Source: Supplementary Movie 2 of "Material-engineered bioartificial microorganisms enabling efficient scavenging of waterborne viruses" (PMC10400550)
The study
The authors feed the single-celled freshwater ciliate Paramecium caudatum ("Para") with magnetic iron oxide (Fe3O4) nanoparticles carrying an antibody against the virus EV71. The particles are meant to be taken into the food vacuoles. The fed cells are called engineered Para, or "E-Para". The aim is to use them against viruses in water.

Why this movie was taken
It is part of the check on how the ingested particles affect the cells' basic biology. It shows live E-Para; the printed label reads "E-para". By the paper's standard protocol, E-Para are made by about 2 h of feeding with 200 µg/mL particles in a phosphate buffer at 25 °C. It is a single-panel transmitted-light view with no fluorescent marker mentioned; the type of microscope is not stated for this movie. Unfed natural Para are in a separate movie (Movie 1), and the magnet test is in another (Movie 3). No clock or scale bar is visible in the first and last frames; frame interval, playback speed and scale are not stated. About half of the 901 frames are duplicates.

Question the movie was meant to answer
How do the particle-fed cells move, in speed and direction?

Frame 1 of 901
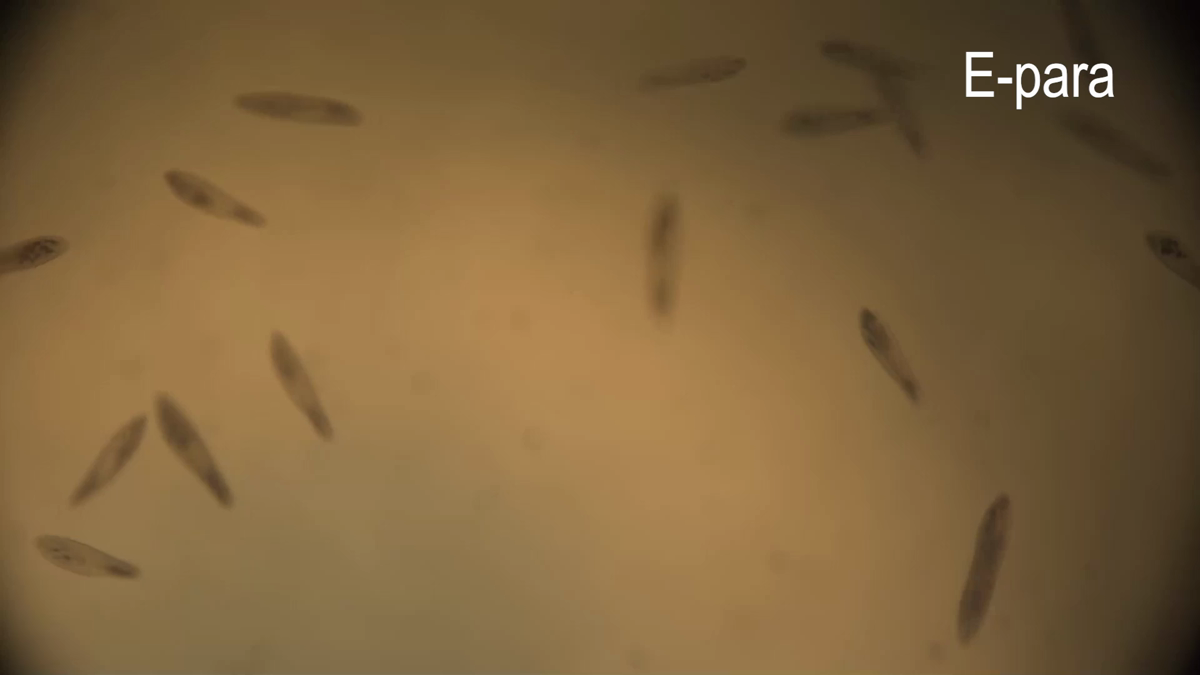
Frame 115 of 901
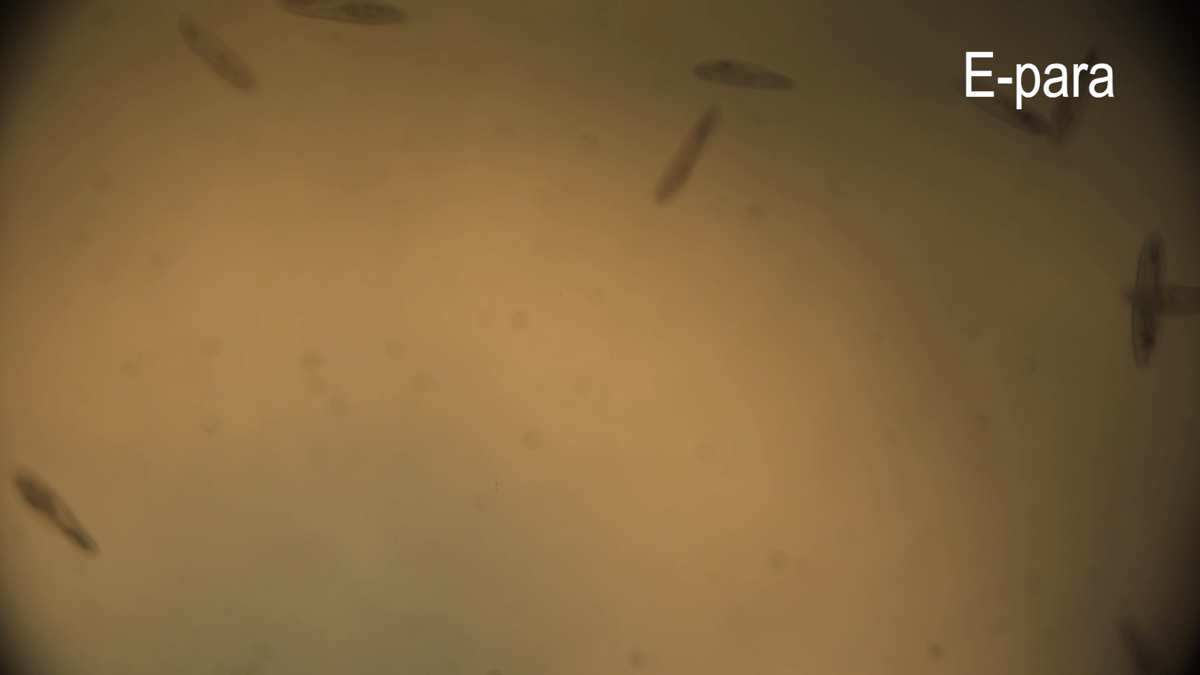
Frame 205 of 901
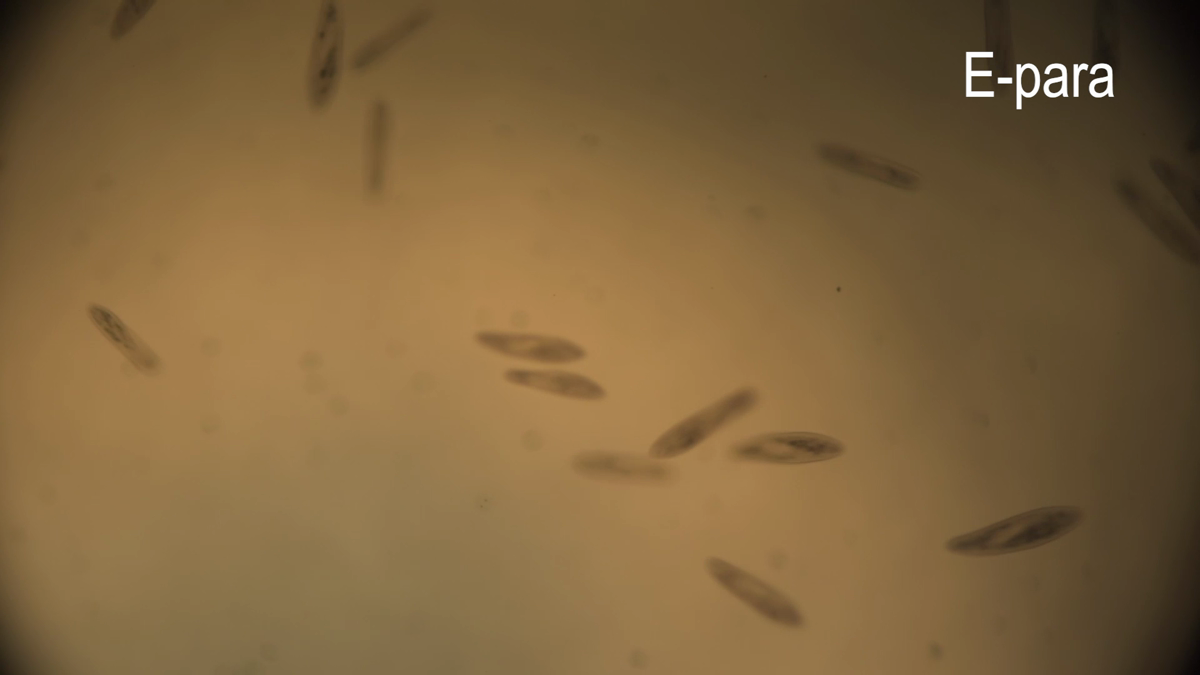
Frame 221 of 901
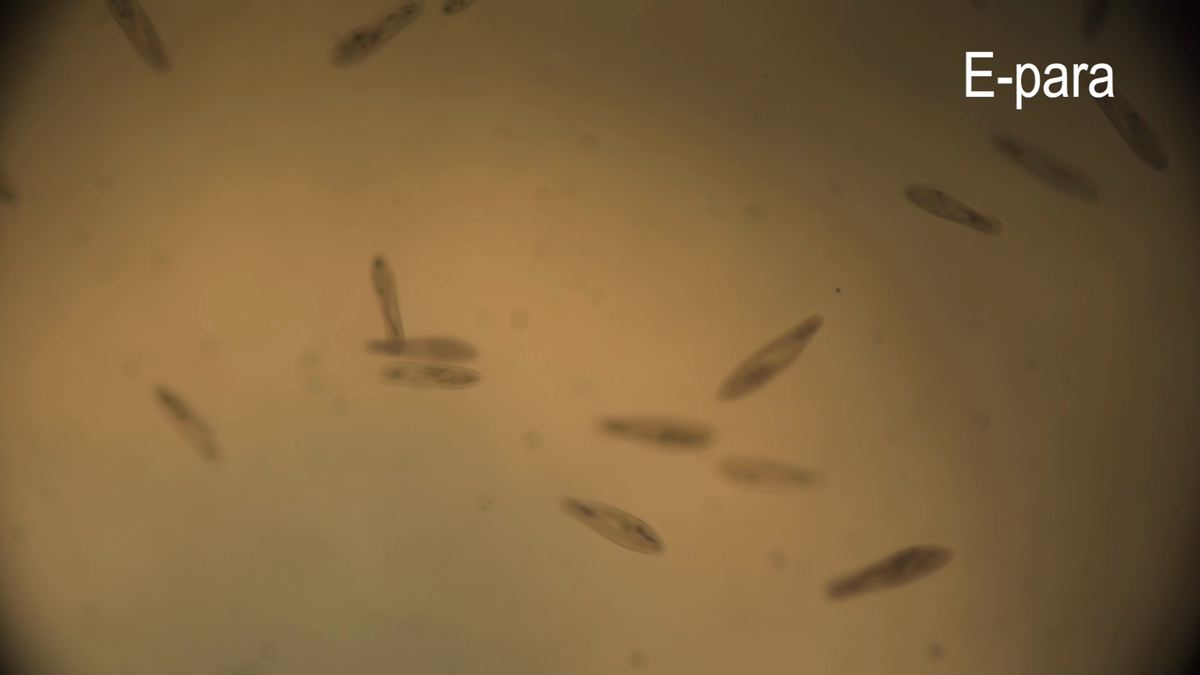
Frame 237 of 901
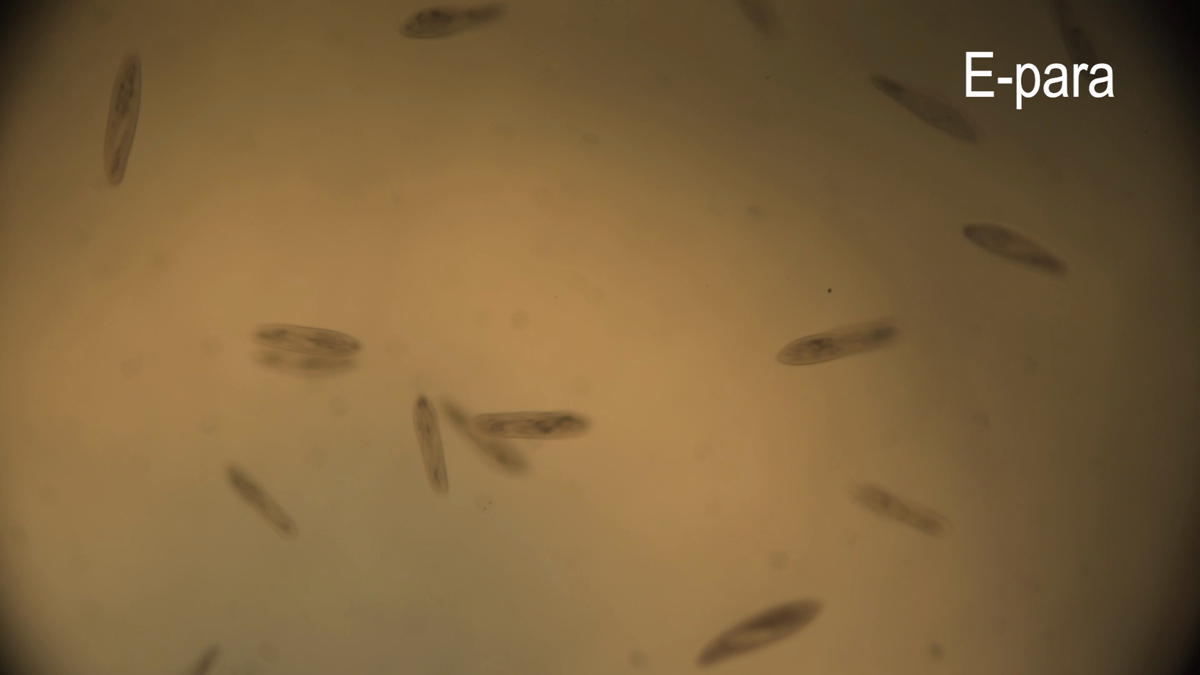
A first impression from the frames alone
Fed cells keep near-normal straight-run pace but turn and pause less often than unfed cells. Seen here: long straight or gently curved runs dominate, and pace is as high at the end as at the start. The earlier measurements in the summary give about 8% of 12-frame steps turning more than 30°, against 34% in unfed cells, and 9% slow steps against 22%. Established: spontaneous turns in Paramecium come from calcium action potentials that reverse the cilia, so turn rate reports membrane excitability and propulsion can change independently. Inference: feeding, the phosphate buffer, or less disturbance may have quietened calcium signalling while leaving dynein-driven swimming almost intact. Phosphate could lower free calcium. A test of speed alone would miss this. There is one movie of each kind, with unknown frame intervals, so the cause is open.

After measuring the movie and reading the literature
Particle-fed Paramecium turn less than clustered unfed cells
In one pair of movies, Paramecium that had eaten magnetic particles swam slightly slower but turned or stopped about three times less often than unfed cells, which were crowded into one patch, so the difference is real between the recordings but cannot be pinned on the particles.

What cannot be settled comes first: there is one fed and one unfed movie, with no replicate, no unfed-in-buffer or bare-particle control, and no calcium, voltage or pH measurement. Cause is untested.

A swimming Paramecium runs forward and now and then gives an avoiding reaction, in which a calcium spike reverses the cilia and the cell pivots into a new direction (established). Run speed and turn rate can change separately, and the source paper quantifies only speed.

The observation holds for these two recordings. With identical tracking, 20 of 135 fed track fragments contain a turn or stop against 60 of 131 unfed ones; per 100 cell-frames the rates are 1.24 and 4.05, a ratio of 3.3 (2.2-5.3). All 20 setting variants agree and nine time blocks do not overlap. Straight runs are 11% slower in fed cells, while mean speed with pauses is 9% higher with an interval touching equality. A clock error cannot give three-fold.

Several measurements narrow it. The mid-field ratio of 7 rests on five fed events. In the left third the two populations turn almost equally over 12-frame steps (28% v 31%). At matched middling occupancy the gap is 1.8-fold, and in the first third 1.9-fold. Some apparent slowing is tilt out of the plane, more so in unfed cells. The reader's 8% was 14% in my hands. Event strips were viewed unblinded and unscored.

The control is not an evenly spread population: unfed cells stay in one column throughout, leaving 39% of the field nearly empty, while fed cells fill it. Gatherings in self-made carbon dioxide, held by avoiding reactions, are classical, and fed cells had been magnet-collected and resuspended. A difference in sample state is my first choice at about 45%. Against it, unfed cells turn at all densities, including sparse areas where the gap is widest, and neither heading measure singles out the patch edge. Turning could also cause the clustering.

The phosphate-calcium idea is weakened because culture medium uses the same buffer and 1.5 mM calcium. Thin films make Paramecium turn, but unfed cells are more often end-on; depth was not measured.

The paper plots 1196 against 988 µm/s, not significant, and states without a plot that direction did not differ. This pair does not bear that out. The nearest earlier study, on magnetite-fed P. caudatum, found unchanged speed and patterns 'not noticeably altered'; what is new here is only an unreplicated turn count. Verdict: a real difference between two recordings, cause open, useful mainly as a warning that speed alone misses turning.

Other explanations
1. Particle feeding lowers turning (about 20%). For: sign, all blocks, survives neighbour exclusion. Against: one movie each, no matched control; contrast almost absent in the left third and 1.8-fold at matched occupancy.
2. Medium, starvation, washing or magnet selection without any particle effect (about 20%). For: fed cells are washed, held 2 h in KDS, magnet-collected; medium and timing for Movie 1 unstated. Against the 'phosphate lowers calcium' version: culture medium is lettuce juice diluted 1:40 in the same KDS with 1.5 mM CaCl2, phosphate and citrate. Free calcium was not measured.
3. Liquid depth or wall contact (about 10%). For: thin films cause frequent turns; depth unstated. Against, indirectly: unfed cells are more often end-on (<40 px in 7.4% v 3.7%) and more varied in focus. Depth was not measured.
4. Clock or scale error (<2%): would have to be 3-fold, but pace differs by 11%, close to the paper's 988/1196 = 0.83. The helix check was too thin (23 v 3 runs).
5. Tracking, tilt or crowding artefact as the whole effect (about 3%): survives 20 settings and neighbour exclusion, though tilt contributes to slow frames.

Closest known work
Nearest: PMC5866280 (passages opened). P. caudatum fed magnetite, swimming speed unchanged and swimming patterns 'not noticeably altered'. Same organism, similar particle; no turn count found there. Left as new: only a turn/stop count from one fed and one unfed movie, confounded with clustering.
PMC9775370 (passages opened): P. bursaria with microplastics, 24 h; slower, circling. Different species, particle and path change.
PMC8208649 (passages opened): review; cue-driven avoiding reactions and gatherings in self-made CO2, the ordinary explanation.
PMC11146437 (passages opened): P. caudatum turns follow a random-rate process with adjustable rate; no feeding comparison seen.
PMC4541324 (passages opened): thin films cause frequent turns.
PMC6586663 (passages opened): nanoparticle uptake and chemotaxis; no turn rate in the passages.
No passage read reports lower turning after particle feeding; that is a limited search, not proof of absence.

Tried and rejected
Rejected as whole cause: tracker settings, near neighbours, clock difference, frame repeats or splices, vignetting hiding cells on the right of Movie 1. Inconclusive: helix period (23 v 3 runs) and outward heading; down-density heading. Weakened, not excluded: phosphate lowering free calcium; thinner film. Not possible: turn rate in Movie 3; rate per second; any replicate.

